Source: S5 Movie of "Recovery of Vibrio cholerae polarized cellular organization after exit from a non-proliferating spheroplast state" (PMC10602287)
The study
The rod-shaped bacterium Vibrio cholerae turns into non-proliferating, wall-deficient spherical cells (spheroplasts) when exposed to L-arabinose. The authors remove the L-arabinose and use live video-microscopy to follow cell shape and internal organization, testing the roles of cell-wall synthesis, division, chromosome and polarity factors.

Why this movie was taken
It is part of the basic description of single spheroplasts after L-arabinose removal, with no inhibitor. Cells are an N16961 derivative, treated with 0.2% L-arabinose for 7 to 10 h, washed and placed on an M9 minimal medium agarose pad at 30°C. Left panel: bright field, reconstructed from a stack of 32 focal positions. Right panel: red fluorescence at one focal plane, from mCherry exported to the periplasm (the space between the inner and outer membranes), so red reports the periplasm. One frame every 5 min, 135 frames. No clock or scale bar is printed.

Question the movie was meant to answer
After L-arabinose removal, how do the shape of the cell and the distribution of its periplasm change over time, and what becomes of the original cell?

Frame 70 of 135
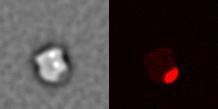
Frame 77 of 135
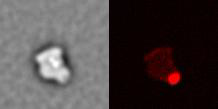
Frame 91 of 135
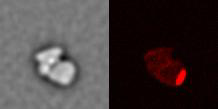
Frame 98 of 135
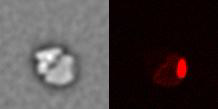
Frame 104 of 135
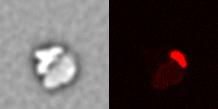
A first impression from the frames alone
Cytoplasm fills the periplasmic bleb; periplasm spreads, then re-collects on the new lobe. Frames: from about 73 dense material enters beneath the rounded mCherry pocket. The pocket shrinks while dim mCherry rises over the whole cell (77-92). By 96-98 the old body is nearly dark and a large cap sits on a lobe full of cytoplasm. Inference: the slack periplasm acts as a reservoir that is displaced and then re-condensed, so excess envelope is sorted to one product without being shed empty. The opposing rises and falls argue against simple bleaching or leakage. The re-condensation takes tens of minutes after hours of slow change, which suggests a switch such as the outer membrane tightening onto a new wall.

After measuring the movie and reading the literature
Periplasm spreads around cell, then snaps back together
In all four cells that could be followed with a periplasm label, the fluid pocket between the two membranes of a recovering wall-less cholera bacterium first spread thinly around the cell over 65-100 minutes. It then gathered into a compact pocket again within 10-35 minutes, in three of the four at a different place.

What could not be tested comes first: neither wall nor outer membrane was imaged with the periplasm label, and the fluorescence is a single, clipped plane. Cause and strict conservation therefore stay open.

A Vibrio cholerae spheroplast keeps its surplus periplasm as a pocket on one side. In S5 the bright cap shrinks by almost half between frames 64 and 85 while dim signal over the rest of the cell rises 2.6-fold; the opposition holds at 15 threshold settings. From frame 92 to 97 five boxes registered to the old body each lose about four fifths of their signal, a lobe box loses 11%, and the cap grows by about 40%. The lobe fades somewhat later, so the difference is one of timing. Cytoplasm grows beneath the pocket and carries it outward; it never fills it.

Spread and fast re-collection occur in 4 of 4 mCherry cells (S1, S2, S3, S5): 65-100 min of spreading, 10-35 min of collapse. In 3 of 4 the pocket re-forms at a shifted site. In S3 a new focus appears on the opposite flank while the body is still lit. Selective emptying of the old body, with the pocket kept on the new lobe, is seen in 1 of 4.

Green bleed-through is excluded for S1 and S2, where red over the cell collapses while green goes on rising. Focus, gain and bleaching each fail to explain a body that darkens as a pocket grows. Evidence against a neat account: displayed total falls 13% in S5, falls by a third in S3 as clipping rises, and gains 30% in S1 between two unclipped frames; and the core is brighter than the rim during spread, so entry into the cytoplasm is unlikely but not excluded.

I read this as one continuous periplasm squeezed first into a thin layer and then quickly out of it. Tightening of the outer membrane onto new wall is compatible with PBP1a at the pocket's inner edge, but is untested.

The paper reports engulfment, expulsion as a vesicle, new vesicles after engulfment, and S5 as a failed case. Fig 1A contains the spread stage without comment; S2 Fig is bright field only. I found no statement of spread and re-collection there, or in the passages read of PMC4401780 and PMC8853513. The source's reference 49 was not found. The event is confirmed and repeated in a small sample; its cause is open.

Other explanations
Focus or tilt change in the single fluorescence plane (about 8%). For: only one plane was taken. Against: steady edge sharpness f91-98, registered old body unchanged in bright field, new spot appearing elsewhere in S1-S3.
Display gain or clipping alone (about 3%). For: S5 peak is always at 255. Against: the old body falls about 79% while the lobe falls 11% in the same frames; S1 and S2 have no clipped pixel at the spread stage, so they are not scaled frame by frame.
Green bleed-through giving false red over the body in S1 and S2 (about 2%). Against: red over green pixels falls from 45.8 to 11.6 (S1 f53-56) and from 43.3 to 11.7 (S2 f62-66) while green keeps rising; S3 and S5 have no green.
Bleaching or leakage as main cause of the fall (about 8%). For: displayed total drops in S5 and S3. Against: a compact pocket grows at the same time in 4 of 4.
mCherry entering the cytoplasm (about 5%). Against: it would have to be re-exported within minutes. My rim-versus-core measure did not support a surface layer (core brighter than rim), so this rival is disfavoured, not excluded.
Septation sealing off the old body: would trap signal there; it may explain why it stays dark afterwards. Not resolved.

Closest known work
Nearest: PMC10602287, the source (opened). Same: engulfment, expulsion, new vesicles after engulfment, failed class. Left as new: the pocket's label spreads over the whole cell before re-collecting (4 of 4), re-collection takes 10-35 min, and in S5 the old body is emptied first (1 of 4).
PMC4401780, beta-lactam tolerance in V. cholerae (opened at keyword passages). Same: in spheres the periplasm is condensed in one compartment pushing the cytoplasm aside. Differs: passages read concern sphere formation, not recovery.
PMC8853513, carbapenem tolerance (opened at keyword passages). Spheroplasts revert to rods after meropenem removal; nothing on periplasm redistribution in those passages.
Not opened, listing only: PMC12880740, PMC5771553, PMC6463199.
The source's reference 49 (V. cholerae recovery after wall antibiotics), the likeliest place for the same event, was not found by search. This gap limits the novelty claim.

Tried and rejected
Full balance sheet: impossible in S5 (one plane, clipped cap); in S1 and S3 displayed totals are not constant (+30%; -33% with clipping). Rim versus core: core brighter than rim during spread in S1, S2, S3 and S5, the opposite of a simple surface-layer expectation; out-of-focus light may explain it, but it is no support. Bright-field area: threshold broke up in several frames from f96, not used. S4 and S6: no mCherry. Membrane, wall and photobleaching tests cannot be run on these files.

